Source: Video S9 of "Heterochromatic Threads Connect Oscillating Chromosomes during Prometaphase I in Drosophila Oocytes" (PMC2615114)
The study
The authors image living and fixed Drosophila melanogaster oocytes in meiosis I to study how homologous chromosomes that have not recombined (achiasmate) behave on the spindle before metaphase arrest.

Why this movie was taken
It is one of the live recordings of FM7/X oocytes in mid-prometaphase I. FM7 is a balancer that suppresses recombination with the normal X, so the two X chromosomes are achiasmate; the 4th chromosomes always are, while the major autosomes are normally held together by chiasmata. Oocytes of about stage 13 were dissected into halocarbon oil and injected with OliGreen (DNA) and rhodamine-tubulin (spindle). Only the DNA channel is shown, in greyscale, in one panel; bright spots are DNA, and the spindle is not displayed. No chromosome is labelled in the two frames seen. Confocal maximum projections of 10 planes 1 µm apart, about 40 s between time points, at 23–24°C; the printed clock runs from 0.00 to 14.02 min over 21 frames. No scale bar is given.

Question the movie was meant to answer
How are the chromosomes arranged relative to one another in this oocyte, and does that arrangement change over time?

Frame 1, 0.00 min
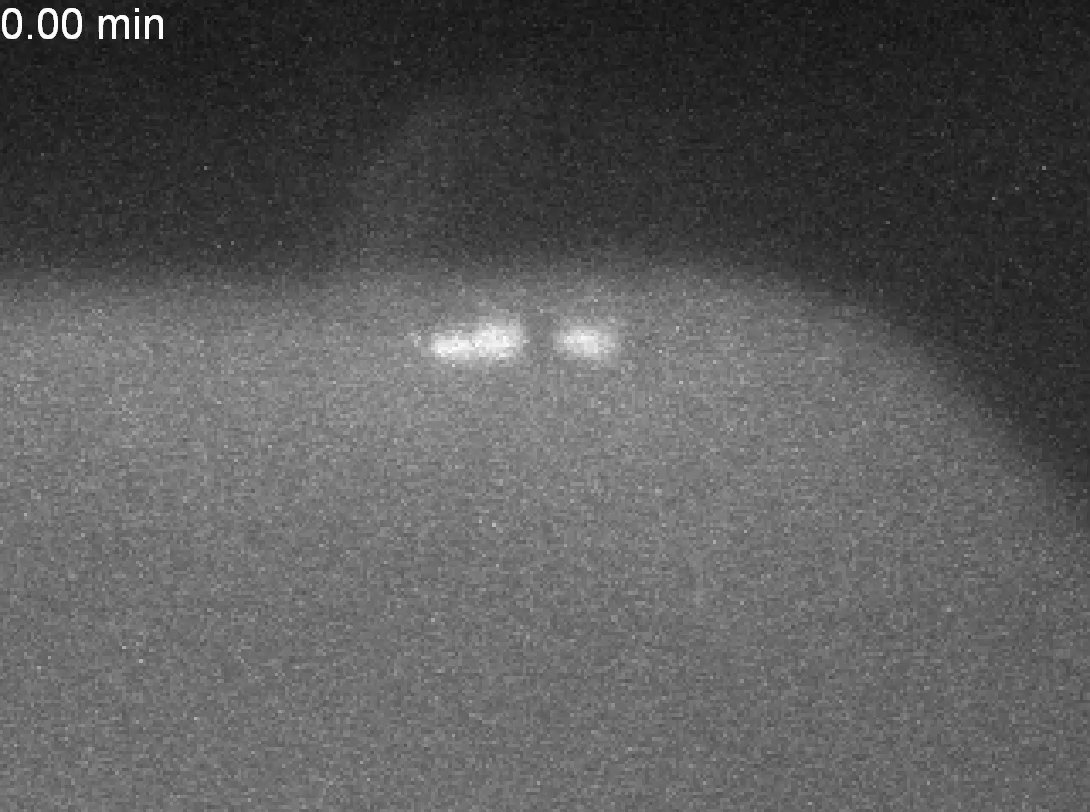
A Drosophila oocyte in meiosis I builds its spindle without centrosomes: in other work, the chromosomes gather microtubules around themselves and motors sort these into a tapered, bipolar array. Chiasmata hold the major autosomes together, so pulling toward opposite poles meets resistance and balances them near the middle. The FM7 and normal X, like the tiny 4ths, lack that link. They rely on pairing between homologous heterochromatin, and the chromokinesin Nod is thought to push chromosomes toward the midzone (PMC3154956). The movie asks whether these partners hold fixed places or keep moving relative to each other and to the autosomes.

At the start, the chromosomes are not gathered into one compact mass. OliGreen shows a two-lobed body and, across a clear gap, a separate body, all in a row just beneath the oocyte surface. The tubulin view of this same oocyte (Video S8) shows that the row follows the spindle's long axis and that the gap lies near its midzone. The DNA is shared unequally: about one third is in the separate body. By genome size an X holds only about an eighth, so this body is probably an autosomal bivalent or a group, and the outer lobe of the main mass could be an X. A faint speck beyond that lobe could be a 4th. No DNA link is resolved across the gap, but a thin one could be lost in the noise.

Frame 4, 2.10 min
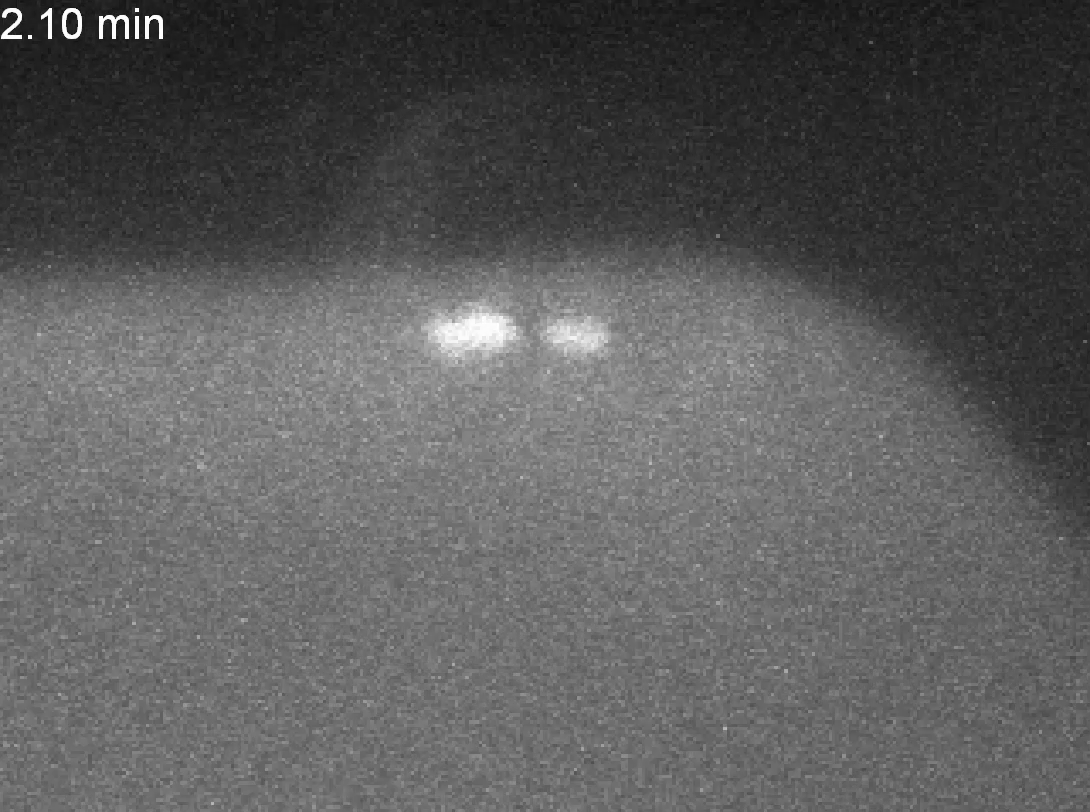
The chromosomes are shifting within the row rather than holding fixed places, but none has visibly changed sides. The separate body first moves slightly farther from the main mass. The gap is widest at 0.70 min, then narrows until it is smaller at 2.10 min than at the start. This is not steady poleward travel. It would fit a changing balance between poleward pull and plateward push, perhaps by Nod, but the spindle is not shown and neither force can be seen. Part of the closing comes from the main mass itself spreading toward the gap. The separate body keeps a little under a third of the DNA throughout, so the two groups change spacing, not content.

Within the main mass, the outer lobe stands out behind a deep notch at 1.40 min, then blends into its neighbour by 2.10 min. It could be an X moving back against an autosome, or the mass may have turned so that the lobes overlap in projection. The whole row also shifts together, which is probably drift. The possible 4th is too faint to follow.

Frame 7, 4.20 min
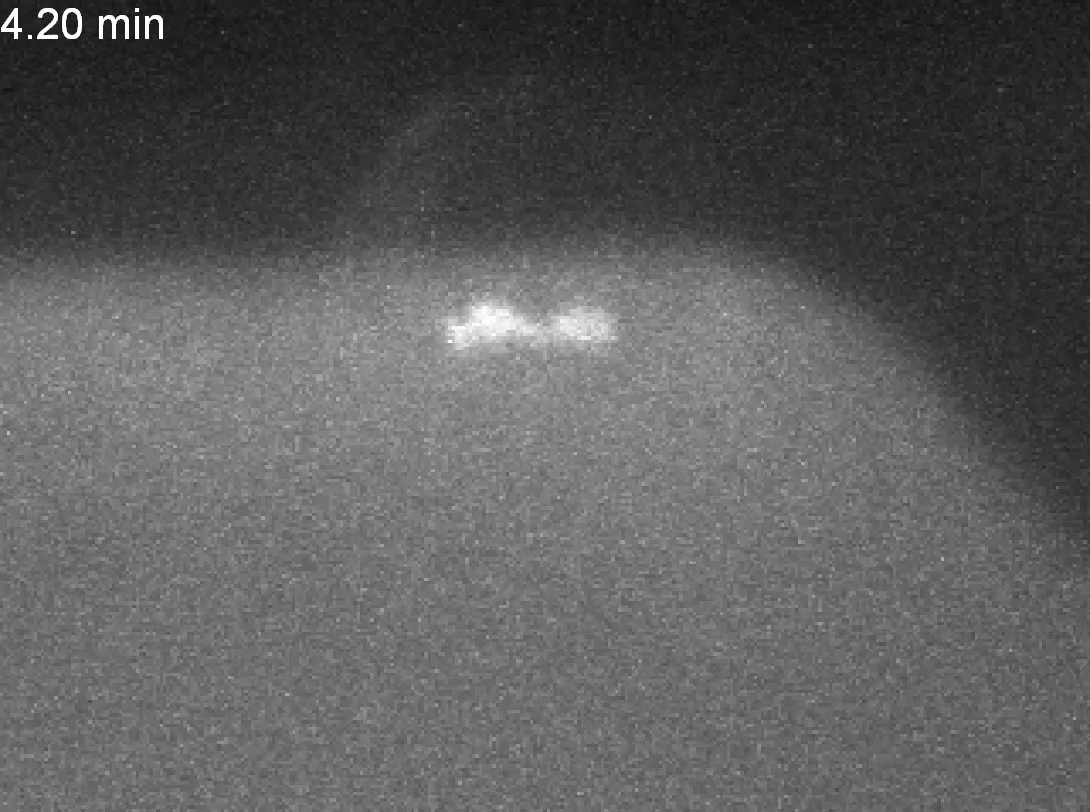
The chromosomes draw together and then, within one roughly 40 s step, become joined in a row as DNA stretches across the spindle midzone. By 2.80 min the main mass has shortened into a compact, bright body, and it stays compact at 3.50 min. The gap widens again, mainly because the mass has withdrawn its edge: the centres of the two bodies stay about equally far apart. This shortening fits the outer lobe having moved in against its neighbour, although turning of the mass is still possible.

At 4.20 min the mass stretches both ways. A lobe reappears on its outer side, and on its inner side a tapering extension reaches across the gap to the separate body. Even at its weakest point this bridge carries nearly half the peak DNA signal of the separate body. That is much for a heterochromatic thread, since full-length threads between achiasmate partners usually fall below detection with a DNA dye (PMC3154956). The bridge is more likely a whole chromosome, or a long arm, caught while moving from the larger group toward the smaller. An X without chiasmata is the best candidate, because it is free to travel. Overlap at different depths could still mimic contact, and the direction cannot be read from this one frame alone.

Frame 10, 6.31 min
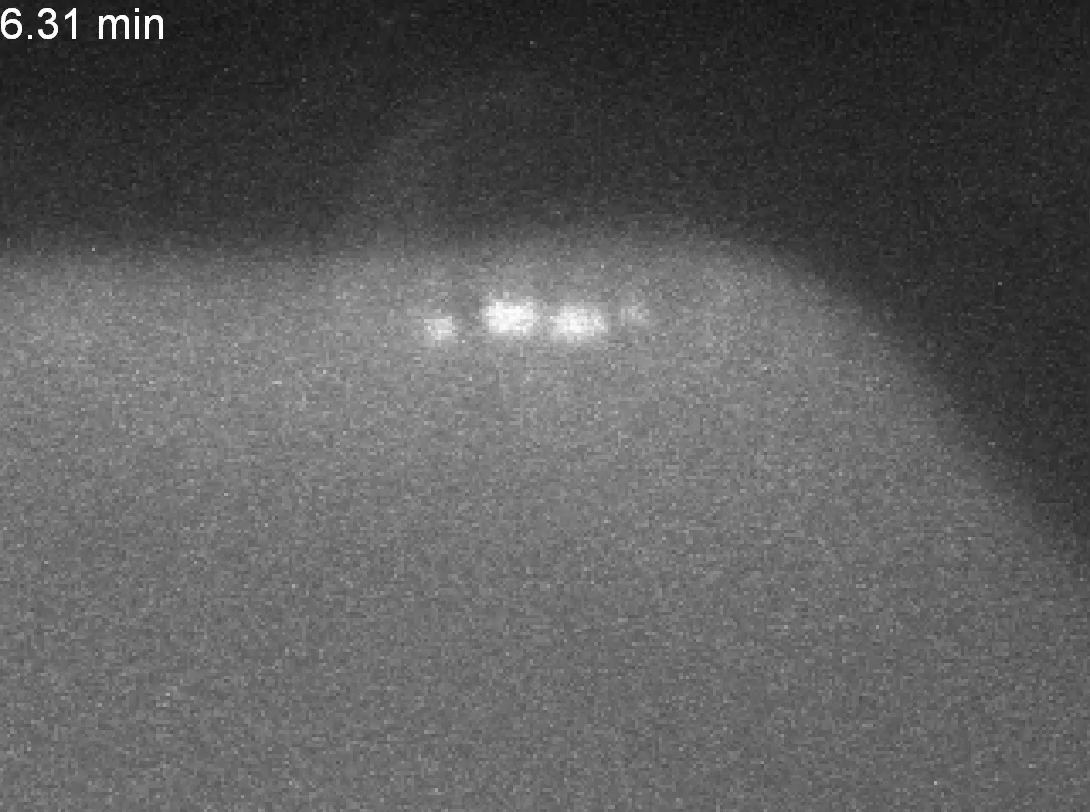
A chromosome has probably crossed the spindle midzone. When the DNA bridge is gone at 4.91 min, the formerly dimmer separate body is much brighter: its share of the DNA has risen from about a third to about 44%, while the main mass has lost a similar amount. The shift stays at 42–46% through 6.31 min, so it is neither flicker nor a brief touch. The gain, about an eighth of all the DNA, is what one X would carry, so an X without chiasmata probably moved across. Fluorescence only estimates DNA content, and an autosome stretching across is possible.

Small chromosomes then separate at both ends while the large bodies draw together. The outer lobe parts from the main mass between 4.91 and 5.61 min, mostly because its large neighbour moves toward the midzone; the lobe itself shifts outward only a little. It holds about 15% of the DNA, so it may be the other X. On the opposite side, the enriched body lengthens outward at 5.61 min and by 6.31 min has a faint small body beyond it, perhaps a 4th or part of an X. Two large bodies, nearly touching, now lie between two small ones; they are probably mostly autosomal. Outward movement fits poleward pull on chromosomes without chiasmata. Heterochromatic threads could still tether them, but none is resolved here.

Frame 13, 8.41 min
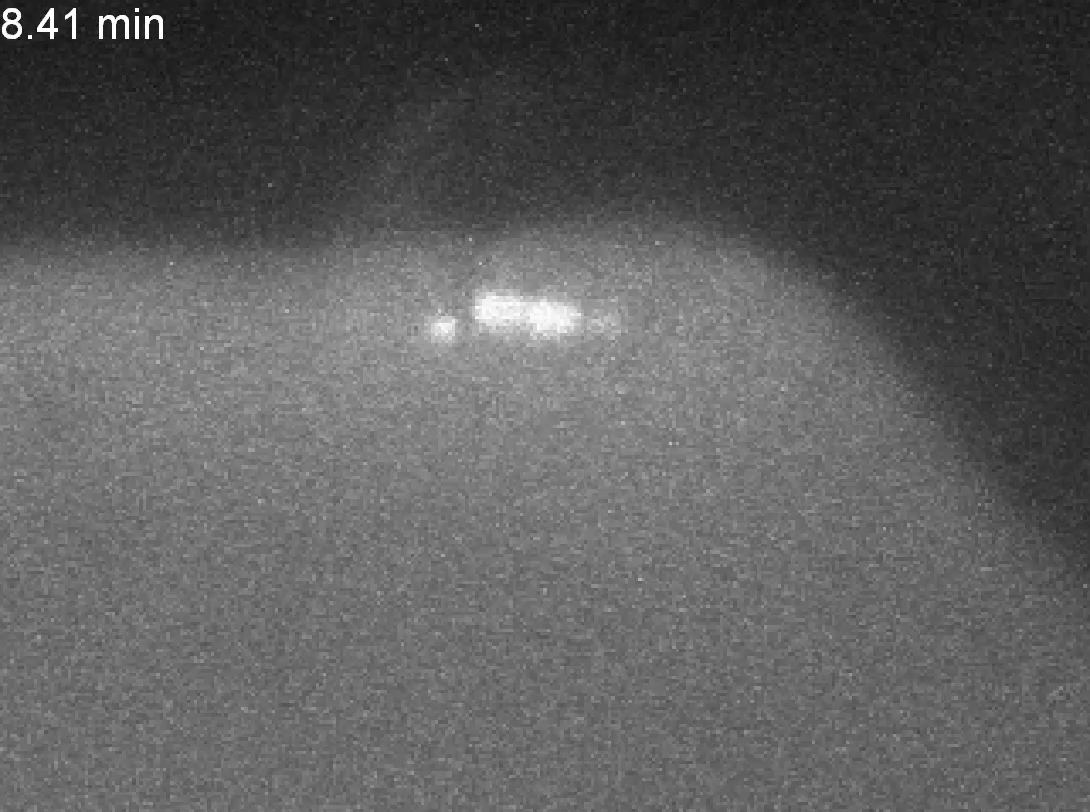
The chromosomes now draw back together while keeping their order: two large bodies inside, one small body at each end. The large bodies approach first, and by 7.71 min the small ones are also closer to them. By 8.41 min the large bodies meet, with no resolved gap, and the row is about one-sixth shorter than at 6.31 min. The fainter small body almost reaches its large neighbour; the brighter one stays separate, though its gap shrinks.

The outward excursion has thus partly reversed on both sides, so it was not the start of lasting segregation. Nod-driven plateward push could outweigh poleward pull here, and stretched heterochromatic threads could also draw partners inward; the DNA signal shows neither. Tilting of the row in depth could mimic some shortening. The small bodies' unequal brightness persists, so it is not flicker, but it could still reflect unequal DNA content, such as an X and a 4th, or depth.

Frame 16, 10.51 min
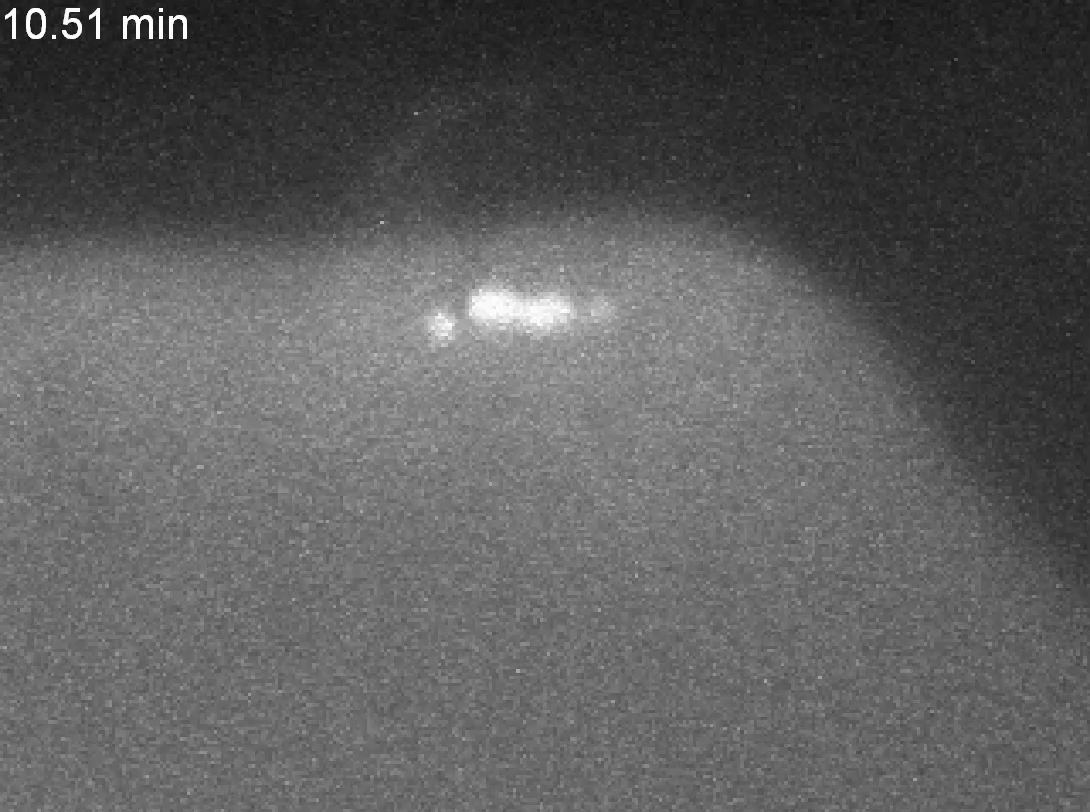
The chromosomes now hold the order of two large bodies inside and a small one at each end, while distances within it still fluctuate. The two sides behave unequally. The brighter small body stays close to its large neighbour, its gap narrowing only slightly. The fainter one separates from the other large body, with the clearest gap at 9.81 min, then almost touches it again by 10.51 min. That gap opens mainly because the two large bodies shift together, without shortening, toward the brighter end; the fainter chromosome itself travels only a little outward. In the next step it does move, coming back inward as the large bodies partly stretch toward it.

A waist between the large bodies returns by 10.51 min, so they probably remain distinct partners or groups pressed together rather than a settled single mass. Small, reversible moves fit a chromosome without chiasmata held near a balance of poleward and plateward forces, or tethered to a partner, though neither is visible. The row is about as long at 10.51 min as it was at 8.41 min, so these swings bring no net gathering or spreading.

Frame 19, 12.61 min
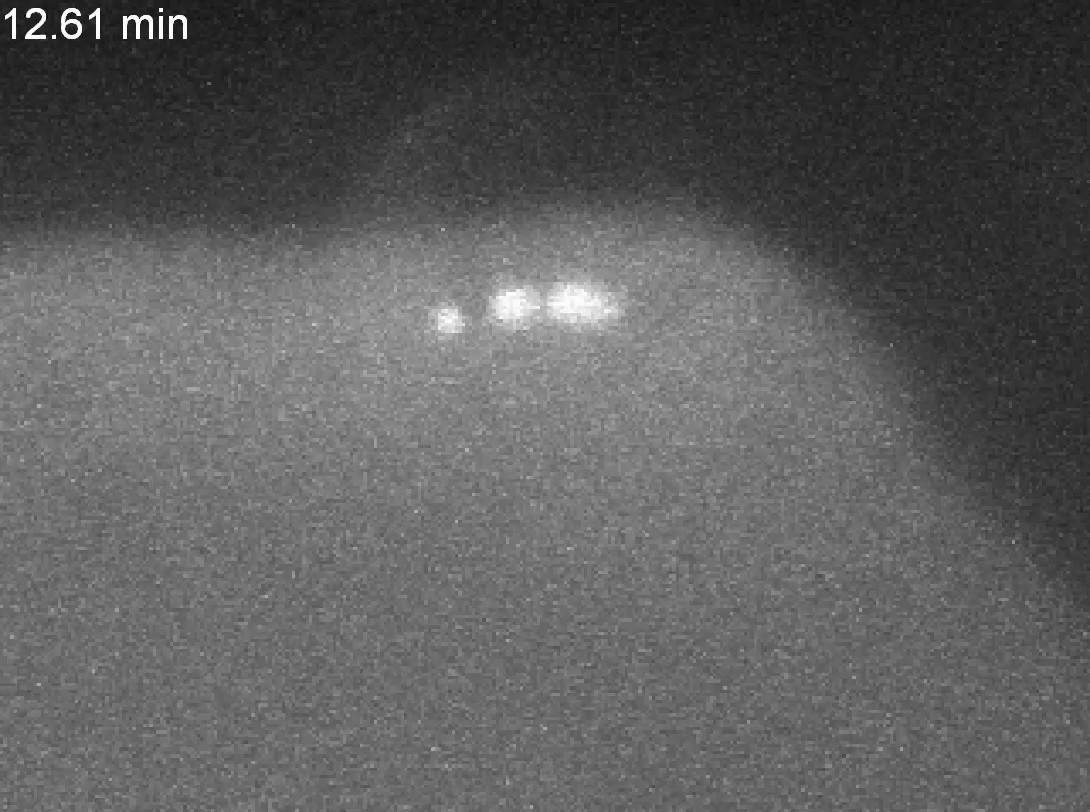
The chromosomes rearrange again, differently at the two ends. The fainter small chromosome stands clear of its large neighbour at 11.21 min, and a slightly narrower gap remains at 11.91 min. Within the next step it merges into that neighbour's outer side, leaving a tapered edge at 12.61 min. The neighbour gains about as much DNA signal as the small body had, so the small chromosome has joined or overlapped it rather than drifted out of focus.

At the other end, the large bodies shift away from the brighter small chromosome by 11.91 min and the wider gap remains at 12.61 min. Part of the shift at 11.91 min is a drift of the whole row, but the large bodies move about twice as far as the small one. The two ends thus behave independently, as expected if each chromosome without chiasmata responds to its own balance of poleward and plateward force.

The large bodies form one block at 11.91 min, then part with a narrow, incomplete gap. Near-total separation of autosomal partners is uncommon in wild-type oocytes (PMC3154956), so the gap probably lies between different chromosomes or bivalents, or is crossed by stretched chromatin. It does not indicate anaphase.

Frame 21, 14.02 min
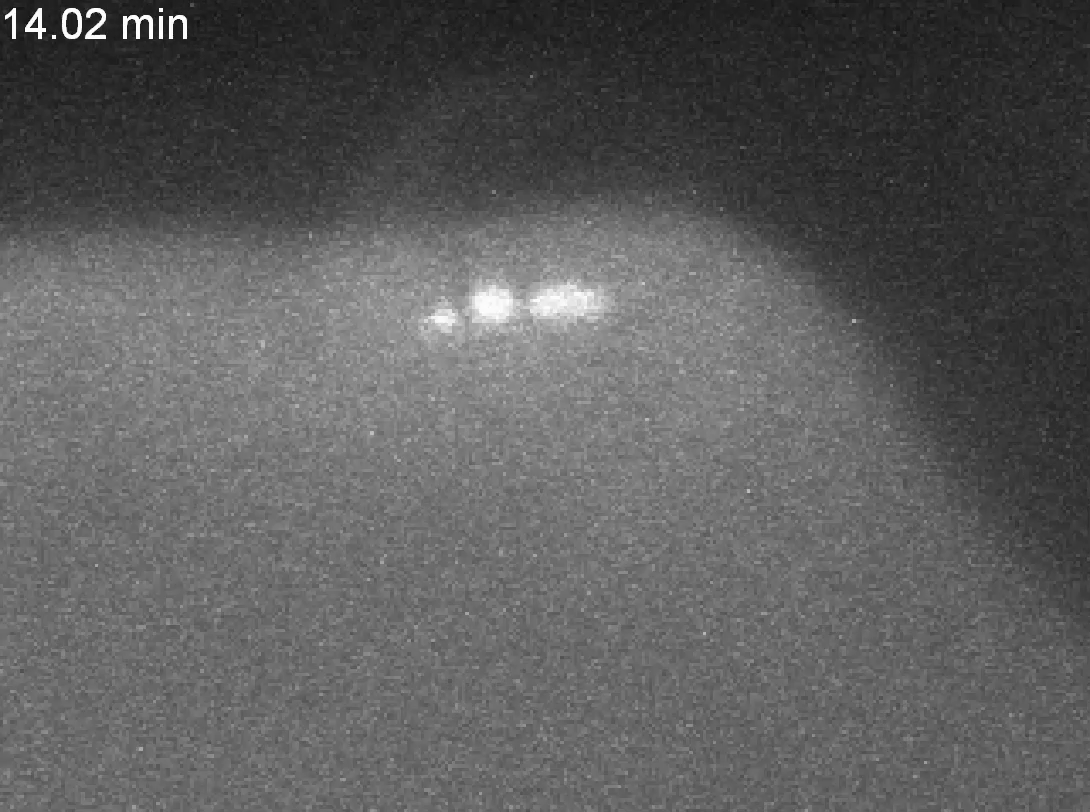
The inner chromosomes keep rearranging to the end of the recording. The large body next to the brighter small chromosome moves toward it over both steps, largely closing the gap that had opened there. It shifts more than either neighbour, so drift of the whole row, which adds to the first step, cannot explain all of this. The same move slightly widens its gap from the other large body, mostly by 13.32 min. These large bodies are therefore separable units, though stretched chromatin too thin to resolve could still join them.

The other large body shortens a little at 13.32 min, then lengthens and thins by 14.02 min. It probably still holds or overlaps the fainter small chromosome, which never reappears separately. The brighter small chromosome gains a faint outward extension, perhaps a stretched arm or a second small chromosome such as a 4th.

The lasting change over 14 minutes is the early one: the DNA on the two sides of the central gap began at about two thirds to one third and ends nearly even, as expected if the X chromosomes began on one side and one crossed the midzone at about 4.20 min. Since then the order shows no clear exchange, while spacing keeps reversing, and no compact metaphase mass forms. The brighter small body is probably one X; the position of the other within the opposite half is unresolved.

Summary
A Drosophila oocyte in prometaphase I balances its chromosomes on a spindle built without centrosomes. Chiasmata hold autosomal homologues together. The FM7/X pair and the 4ths lack chiasmata, and in other work they rely on heterochromatic pairing, threads between partners and the plateward push of Nod.

Here the chromosomes begin as a two-lobed mass and a separate body holding about a third of the DNA (0.00 min), on either side of a gap near the spindle midzone. At 4.20 min a substantial DNA bridge spans the gap. By 4.91 min it is gone, and the separate body has gained about an eighth of the total DNA while the main mass has lost a similar share. An X has probably crossed the midzone. By 6.31 min a small body lies beyond each end of two large ones. The row then contracts, and the large bodies touch at 8.41 min. The fainter small body swings out and back, then merges with its neighbour by 12.61 min, when the large bodies begin to part again.

Such moves fit shifting poleward and plateward forces, perhaps with elastic tethers. Neither the forces nor the spindle is shown in this movie, and no anaphase or lasting single mass appears.

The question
The chromosomes lie in a row, which the tubulin view of the same oocyte (Video S8) shows to follow the spindle axis, and the arrangement changes. The main change is in content as well as spacing: DNA on the two sides of the central gap goes from about two thirds and one third before 4.20 min to 54–58% and 42–46% from 4.91 to 7.71 min, and nearly even at the end. This is best explained if the X chromosomes began on the same side, an arrangement the study is reported to have found (PMC2631148), and one crossed. Four bodies are then resolved at 6.31–11.91 min and three by 12.61 min. Their order shows no clear exchange, but spacing and contacts keep changing, often within one 40 s step.

No chromosome is labelled. Identifying the traveller as an X rests on its DNA amount and its lack of chiasmata. Fluorescence only approximates DNA content, and projection overlap could hide other exchanges.

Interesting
1. The bridge at 4.20 min and the lasting transfer of DNA that follows look like one X crossing the midzone in about a minute. I am fairly confident of the transfer, less so of the identity. A stretched autosome is the main alternative. Live locus tags on the X would test this, and reducing Nod would test whether it is needed.

2. The two small end bodies move independently and differ in DNA signal, about 15% and 7–9% of the total. The brighter fits a single X. The fainter lies between a 4th and an X in signal and may be either, or only part of a chromosome. FISH for X and 4th satellite repeats in fixed oocytes would distinguish these.

3. The large inner bodies touch at 8.41 min yet lie apart at 14.02 min. They are probably separate autosomal bivalents, one of which may hide the crossed X. Separability is moderately certain; composition is unknown. Chromosome-specific FISH would identify them, and an H3S10 phosphorylation stain, which marks threads (PMC3154956), would show whether achiasmate partners stay linked across the row.

